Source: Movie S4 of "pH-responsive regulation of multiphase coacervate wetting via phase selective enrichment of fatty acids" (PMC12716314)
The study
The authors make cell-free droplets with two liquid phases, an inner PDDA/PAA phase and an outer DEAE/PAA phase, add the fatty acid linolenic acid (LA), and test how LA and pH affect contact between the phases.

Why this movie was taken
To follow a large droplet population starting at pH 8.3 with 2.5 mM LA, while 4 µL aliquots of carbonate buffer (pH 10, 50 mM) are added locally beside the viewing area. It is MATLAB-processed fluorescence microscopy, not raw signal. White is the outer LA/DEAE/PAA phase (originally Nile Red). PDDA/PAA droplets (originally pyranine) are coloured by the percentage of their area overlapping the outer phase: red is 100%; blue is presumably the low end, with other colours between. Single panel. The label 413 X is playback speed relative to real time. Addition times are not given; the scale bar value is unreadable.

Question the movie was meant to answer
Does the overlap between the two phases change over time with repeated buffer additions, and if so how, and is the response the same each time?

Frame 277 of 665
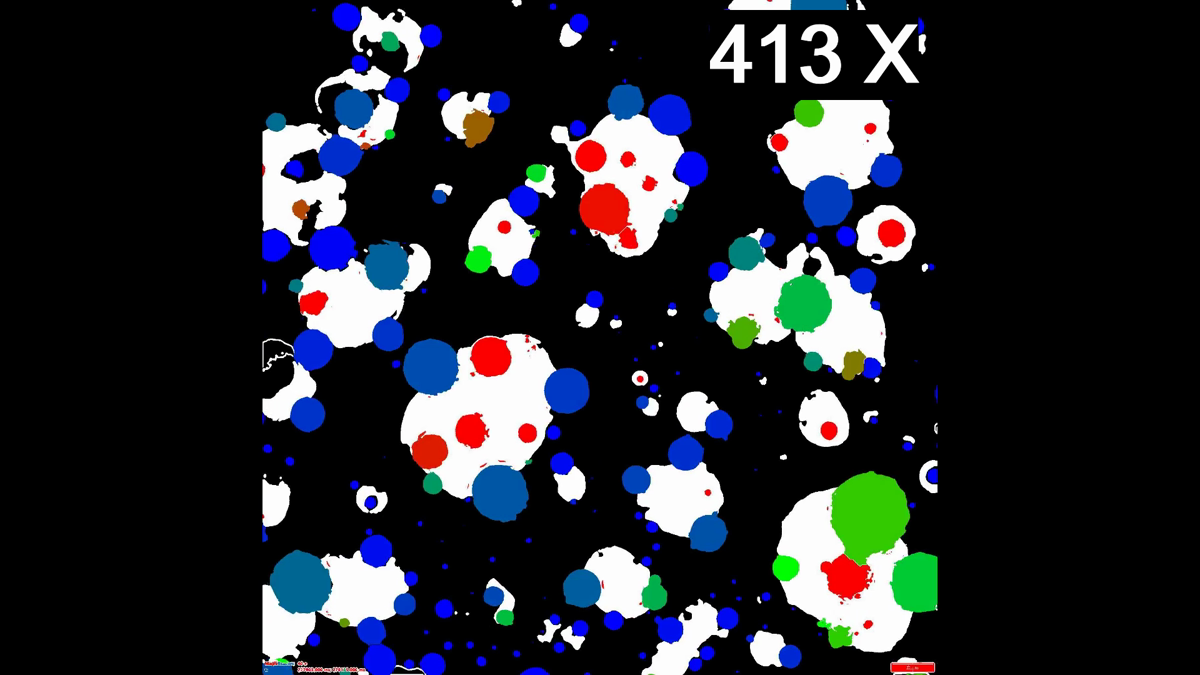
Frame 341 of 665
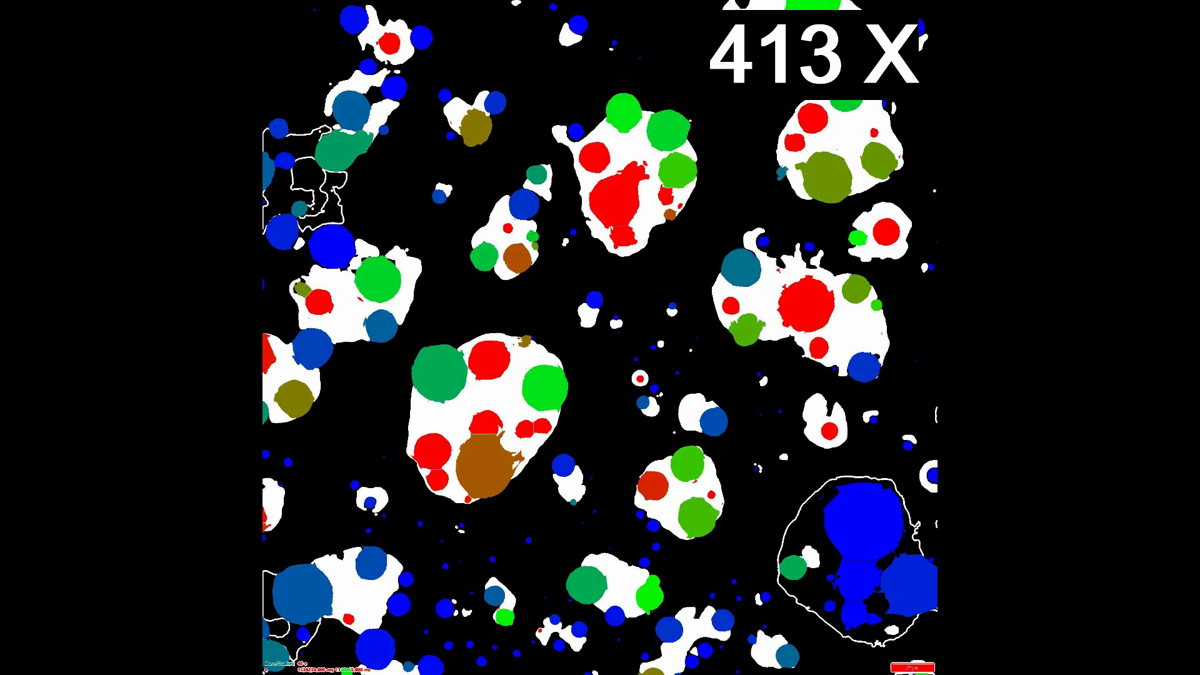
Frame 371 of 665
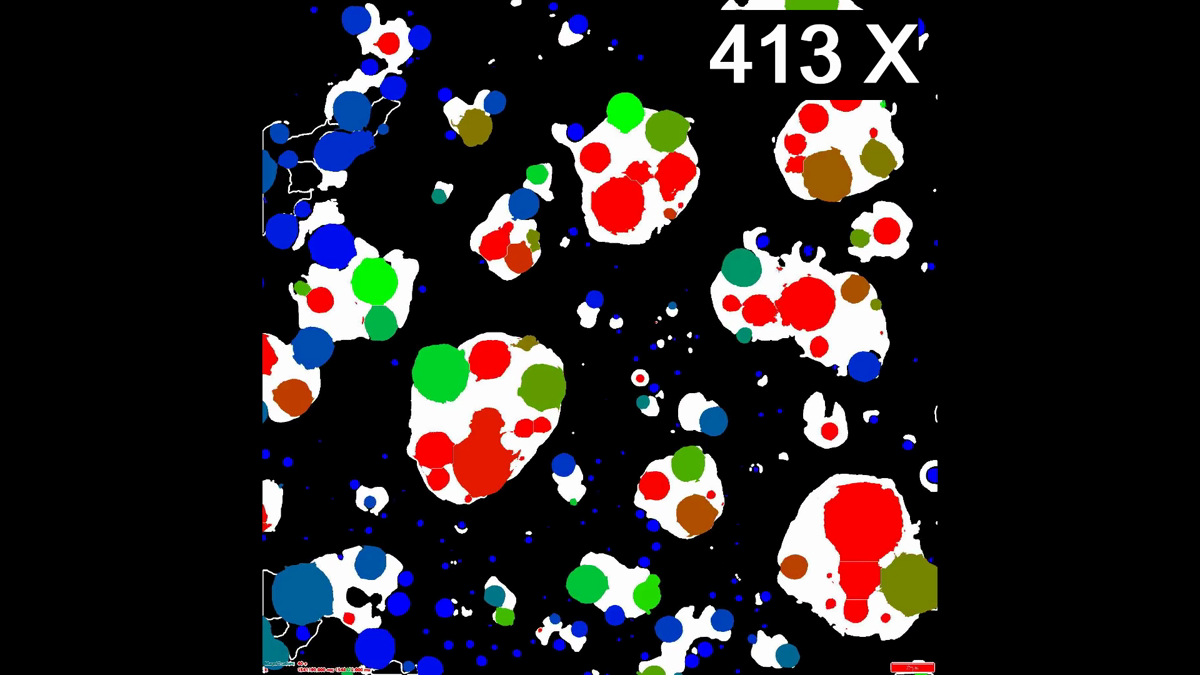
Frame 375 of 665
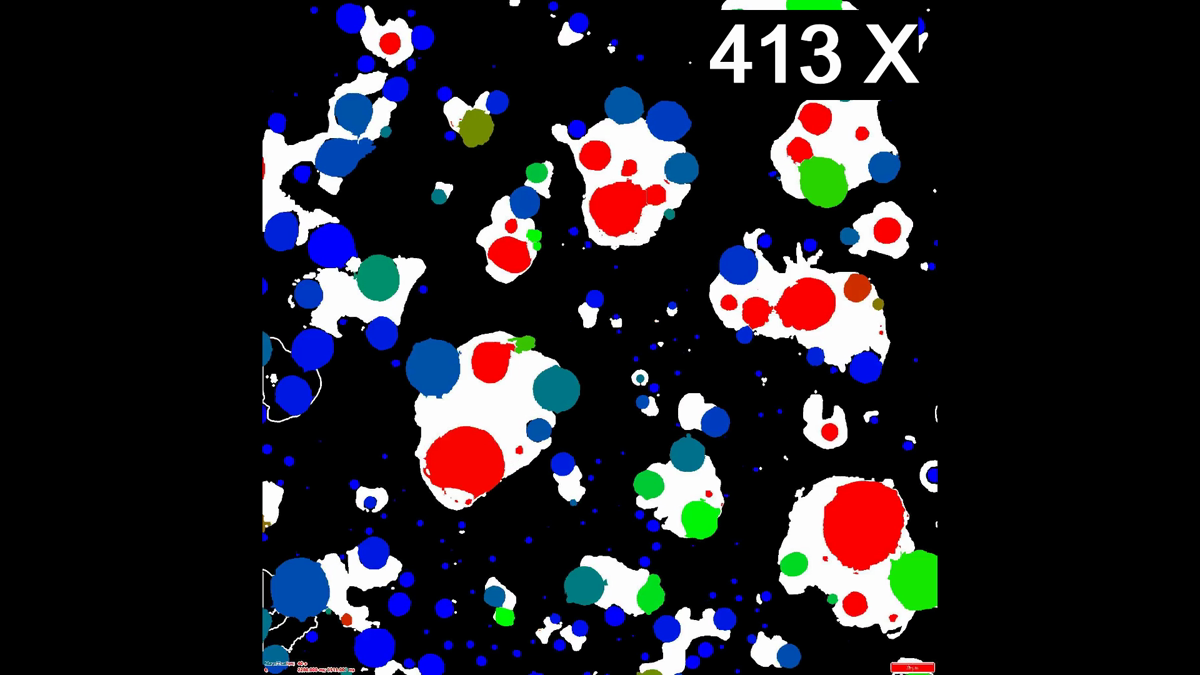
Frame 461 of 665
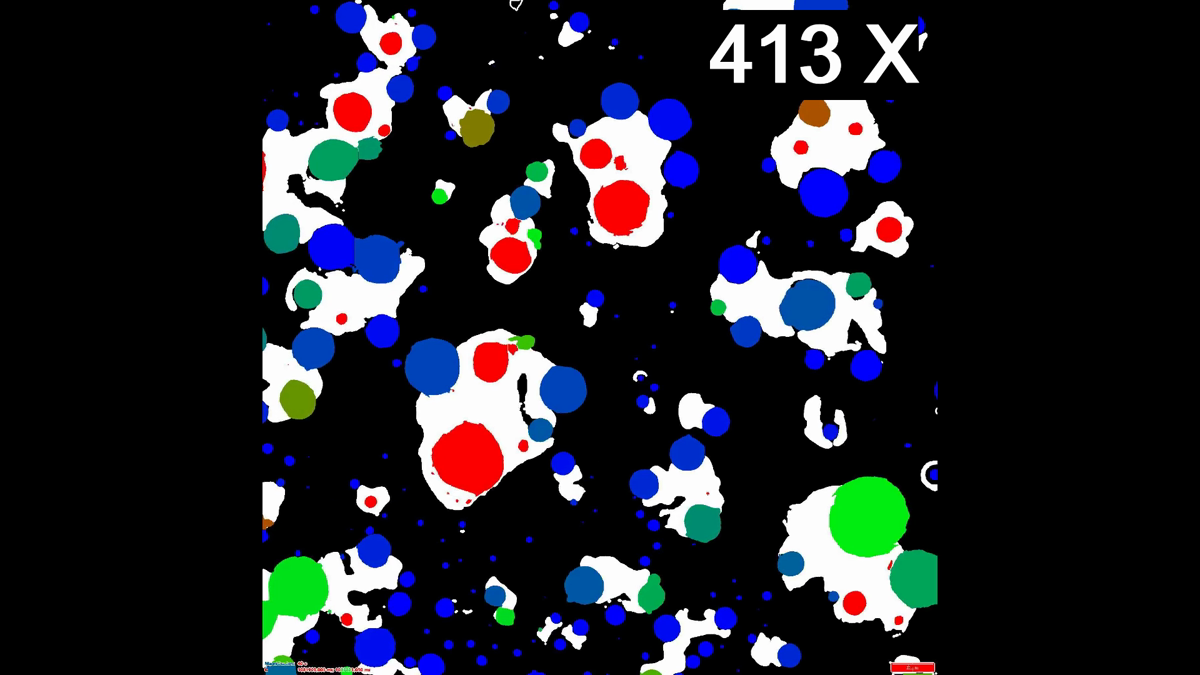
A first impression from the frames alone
The outer phase stops rounding up: horns, notches and U-shapes persist, and broad wetting no longer returns. Seen: after the first expulsion the outer-phase bodies become smooth and round (114-170). From about 265, concave shapes appear and last. The left-centre body has an arm or point at its right side from 265-302 that is still there at 661. The small U-shaped body keeps its cavity for hundreds of frames. Central and branched bodies are angular from 375 on. After the partial plateau at 371, no field-wide re-engulfment follows. Known: tension should pull a free liquid body of this size towards a smooth shape. Inference: repeated base and recovery may stiffen this phase (gelation, LA soap or liquid-crystal structure) or pin it to the glass. Wetting would then fail because flow is arrested, not because pH fails to recover.

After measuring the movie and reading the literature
Outer droplet phase stays notched after repeated base
In one field of two-phase droplets dosed repeatedly with base, the outer liquid ends with dents and points that last for over an hour and no longer wraps the inner droplets again; whether it has stiffened, is held at its edges, or simply sits in liquid that stays too alkaline was not tested.

First, what is missing: no movie here measures stiffness, pH or contact with glass, and no acid is added at the end. The cause is therefore open.

What is seen, in one field of one experiment, is that the outer phase ends notched and pointed and does not wrap the inner droplets again. Re-wetting peaks four times after the start-up state fades, then no more. The concave share of droplet-free outer edge goes from about 0.12 in cycles 2 and 3 to 0.16 in cycle 4 and 0.22 in cycle 5. Raw Nile Red in Movie S5 shows the notches in both bodies measured. The U-shaped and branched bodies were seen only in masks.

Several measurements limit this. If attached droplets are counted as part of each body, solidity does not fall over cycles. The late drop in the central body depends on threshold. Notches appear before frame 265, the supposedly smooth period includes ragged edges, and the field was branched at frame 1.

Complete arrest does not fit the central body, where a dark neck between inner droplets fades over cycle 5, and one inner-phase fusion rounds quickly near frame 641. But other results point to slowness: the large inner droplet lengthens, outlines change little late on, and the paper's inverse capillary velocities predict relaxation in seconds to minutes, not an hour (inference). Stiffening is neither shown nor excluded.

Attached droplets and opened cavities probably hold part of the edge: 70-92% of concave edge is beside a droplet, and the branched cluster's spikes flank an opening cavity. Yet the mask paints droplets over white, and concavity away from droplets also grows, so this is not the whole answer. Net shrinkage is not shown. Angular bodies in the oleic acid movie from its first frame hint at glass or composition. One base dose in S1, a different mixture, leaves mostly smooth outlines.

The authors attribute the lost fifth recovery to buffer accumulation and pH possibly above 9. My dye-ratio check agrees after dose 5 but follows only two of four earlier recoveries, so it does not settle this.

Fig. 3e plots the fatigue and Figs. 3d and S19 picture the bodies. Of other papers, the nearest I opened, PMC13182209, shows vacuolation, not build-up over cycles. What is left is a modest description, not a mechanism.

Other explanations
Stiffening by repeated base (gel, soap or liquid-crystal structure), about 25%. For: shapes outlast calculated viscous times about 30-fold or more (inference); concavity rises; late outlines change slowly. Against: complete arrest does not fit the fading neck in 1 of 1 profiled body. No mechanical test.

Glass pinning as the main cause, about 15%. For: S6 bodies are angular and spread from its first frame (by eye); PEG-silane coating is described generally, but the passages read do not say it was used for cycling. Against: bodies did round up from branched shapes early in S4. No side view.

Mask artefact alone, about 5%. For: threshold dependence, hollow-outline failures at 341 and 623, flat union solidity, brightness jumps. Against: notches are present in raw S5 in 2 of 2 bodies.

Ionic strength from added buffer, about 5%. The authors propose it for oleic acid (Fig. S20); not separable here.

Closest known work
PMC12716314 (source, opened): the same lost re-wetting, vacuolisation and LA thickening. Left over: the outline of the outer phase over cycles, measured here in one field.

PMC13182209 (opened by keyword passages), nearest other paper opened: multiphase coacervates converted to nested vesicles; unconverted ones vacuolate and expel guests. Differs: no base cycling or build-up of notches in the passages seen.

PMC12636018 (abstract only): particle-filled drops hold non-spherical shapes; silica filler and shear.

PMC10413963 (abstract only): arrested domains in chitosan/hyaluronan coacervates; no cycling.

PMC12232295 (abstract only): multiphase wetting set by an interfacial protein.

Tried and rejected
Pyranine/Nile Red ratio as a pH readout: rejected, it follows only 2 of 4 recoveries and 2 of 4 sampled doses. Net shrinkage of the outer phase: rejected as a claim, areas at 661 are no smaller than in cycle 2 for the two bodies measured. White-plus-droplet solidity: no decline. The first U-body tracker missed its target, fixed in a check. One curvature run crashed on an even frame number, redone in a check. Raw segmentation at 501 merged with background. Drift: 0 px in every pair tested. Searches for shape arrest after cycling found no match.

